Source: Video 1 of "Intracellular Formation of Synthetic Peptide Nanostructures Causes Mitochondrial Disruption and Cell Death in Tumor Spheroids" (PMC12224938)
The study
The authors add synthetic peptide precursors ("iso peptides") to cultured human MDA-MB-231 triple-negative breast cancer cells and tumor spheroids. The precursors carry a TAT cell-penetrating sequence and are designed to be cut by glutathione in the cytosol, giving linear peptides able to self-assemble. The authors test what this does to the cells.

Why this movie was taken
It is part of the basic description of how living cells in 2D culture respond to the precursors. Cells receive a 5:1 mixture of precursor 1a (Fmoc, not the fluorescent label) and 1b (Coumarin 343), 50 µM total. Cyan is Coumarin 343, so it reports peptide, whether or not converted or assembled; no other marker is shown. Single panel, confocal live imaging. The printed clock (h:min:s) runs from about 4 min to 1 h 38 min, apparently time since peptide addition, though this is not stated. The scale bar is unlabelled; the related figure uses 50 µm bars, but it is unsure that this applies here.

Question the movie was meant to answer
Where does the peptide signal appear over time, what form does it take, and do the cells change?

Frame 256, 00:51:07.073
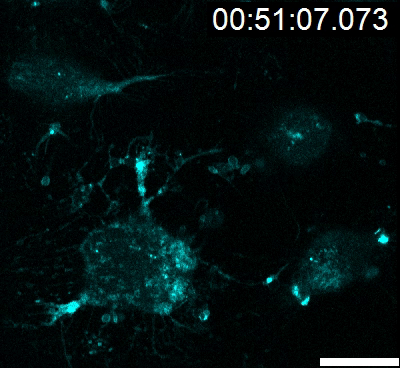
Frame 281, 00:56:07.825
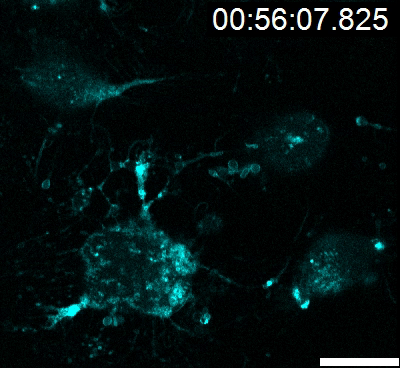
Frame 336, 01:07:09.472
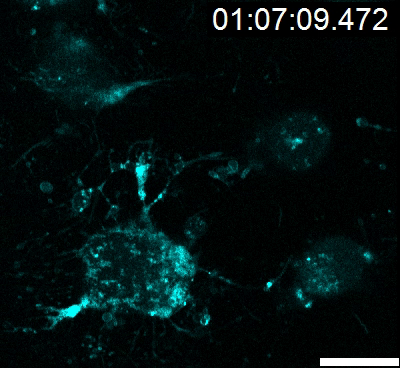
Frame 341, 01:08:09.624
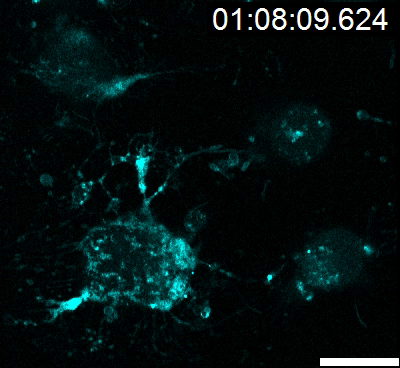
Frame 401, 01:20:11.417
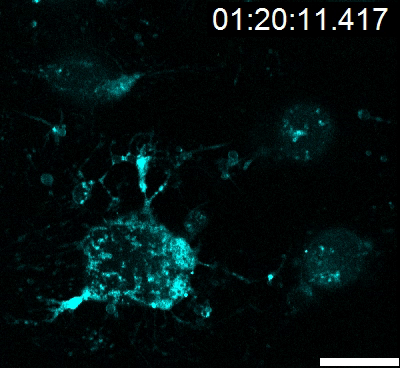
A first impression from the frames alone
Cell interior and outline become almost fixed in place while the cell stays anchored and bright. Frames: grains beside the nucleus were rearranged within minutes up to about 46 min. From about 52 min the same grains, chains and clumps can be recognised to the end, and the outline, stalk and lower anchor also hold. Established knowledge: organelles in healthy cells normally move within minutes. Inference: the cytoplasm may have been stiffened by assembled peptide below the resolution limit, or transport may have stopped through energy loss, cytoskeletal damage, crowding or death with the shape preserved. A gel-like arrest would be the most novel of these, and this cell does not lose its haze as the third cell does.

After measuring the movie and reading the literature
Some peptide-loaded dying cells stop moving inside
In 3 of 11 measured cells given a toxic self-assembling peptide, the fluorescent grains stop changing place within about 30 to 55 minutes and stay put, which fits energy loss and dying at least as well as a gelled interior; the movies cannot tell these apart.

The arrest is real in this cell, but it is not general, and its cause is untested: no movie has an inert tracer, an energy reporter, a leak dye or a control treatment.

The movie holds 99 true images, one per minute. After alignment on residue stuck to the dish, the grains of the large cell are seen to move inward and change neighbours until about 45 min. Between 45 and 55 min this ends: block displacement over 5 min falls from 1.2-1.8 px to 0.2-0.3 px, and the noise-normalised 5-min match rises from a median of 0.68 to 0.99. Dimmer late frames would not have hidden this. The first reader overstated three things. The outline shrinks to about 75 min, the stalk and anchor were steady by 16-24 min, and part of the haze goes. The nucleus also fades by 36 min, so we may be looking at a lower layer.

Across three movies, 3 of 11 measured cells show sustained fixation: this cell and cells A and B of Video 3. Two more, both peptide-poor, become nearly static late. A peptide-rich cell, F, is not fixed until 122 min. The Video 2 cell is not seen to fix; it is dim and lifting. So peptide load and arrest go together only loosely.

Video 3 offers a hint on order. A and B lose their mitochondrial stain at 17-32 min and become steady at 32-40 min; A does so before most of its peptide gain. Two of three stain-keeping cells stay mobile. But one stain-keeper, D, also settles, and F takes some 45 min after losing the stain. I withdraw my earlier claim of static mitochondria in A and B: the stain was gone, and the remaining red follows the peptide.

I therefore favour energy loss and dying in an anchored cell (about 60%). The paper's oxygen data, a population measure, fall on a matching clock. Actin loss alone is a poor cause, since latrunculin loosens endosomes in mammalian cells (PMC10939199). Gelation stays possible (10%), but electron microscopy shows patches, not an evident mesh.

The nearest known work I opened is organelle and tracer arrest in energy-depleted yeast (PMC4850707); a designed hydrogel inside HeLa cells shows that a network can hold shape (PMC6401164). The paper's figure for this experiment ends at 30 min; S26 runs to 70 min but shows rounding; control cells are fixed and almost probe-free. What is left as new is the timing of stillness in three cells: a useful detail of a familiar kind.

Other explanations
1) Peptide network gels the cytosol, about 10%. FOR: all 3 clearly fixed cells are peptide-rich (3 of 4 measured peptide-rich cells); none of the peptide-poor ones is fixed as early. AGAINST: peptide-rich F is not fixed until 122 min; peptide-poor D and dim UR become near-static; A stops before most peptide gain; CLEM shows discrete patches, no evident cell-wide mesh, at 100 uM and 4 h. A sub-resolution mesh is not excluded.
2) Grains lie on the ventral membrane or attachment remnants, about 15%. FOR: nucleus leaves the section by 36 min; retraction fibres share the plane; stalk fixed early. AGAINST: bulky edge clumps also hold, and A and B hold in sections that include the nucleus. No z-stack, so untested here.
3) Late contraction simply ends; grains never had much independent motion, about 10%. AGAINST: local match 0.69-0.76 after block shifts, though rotation or out-of-plane motion could lower it.
4) Artefact of repeats, drift, focus or brightness, under 5%: repeats removed, drift corrected, degradation test negative.

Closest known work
Nearest opened: PMC4850707 (Munder 2016; passages). 2-DG plus antimycin strikingly reduces organelle and tracer mobility in yeast by acidification and protein assembly; S. pombe and Dictyostelium also tested. Same: internal movement arrests on energy depletion. Differs: other organisms, natural assembly, inert tracers used. PMC6401164 (Lin 2019; passages): a covalent hydrogel made inside HeLa cells keeps morphology and slows actin loss. Same: synthetic network could hold shape. Differs: 4-40 wt%, deliberate, no arrest timing. PMC10939199 (passage): in mammalian cells latrunculin enlarges endosome confinement, against actin loss alone as cause. PMC12224938 (source): same cells, injury but not arrest. Abstract only: PMC4811765. Left as new: only the timing of arrest in 3 of 11 peptide-treated MDA-MB-231 cells.

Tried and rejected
Unaligned correlation: false blocks from field jumps. Repeats, drift and brightness as whole cause: rejected. Purely coherent contraction before arrest: disfavoured. Arrest as a general response: rejected, 3 of 11. Arrest as specific to peptide-rich cells: not upheld (UR, D; and F late). Static mitochondria in A and B: withdrawn, stain lost and residual red tracks cyan. Video 2: body correlations low, cell dim and lifting, search only +/-6 px; its left-behind clump is steady (0.92-0.97 from 70 min). Block tracking failed at the image edge for substrate, UR and LR, replaced by region values. No um speeds: bar unlabelled.

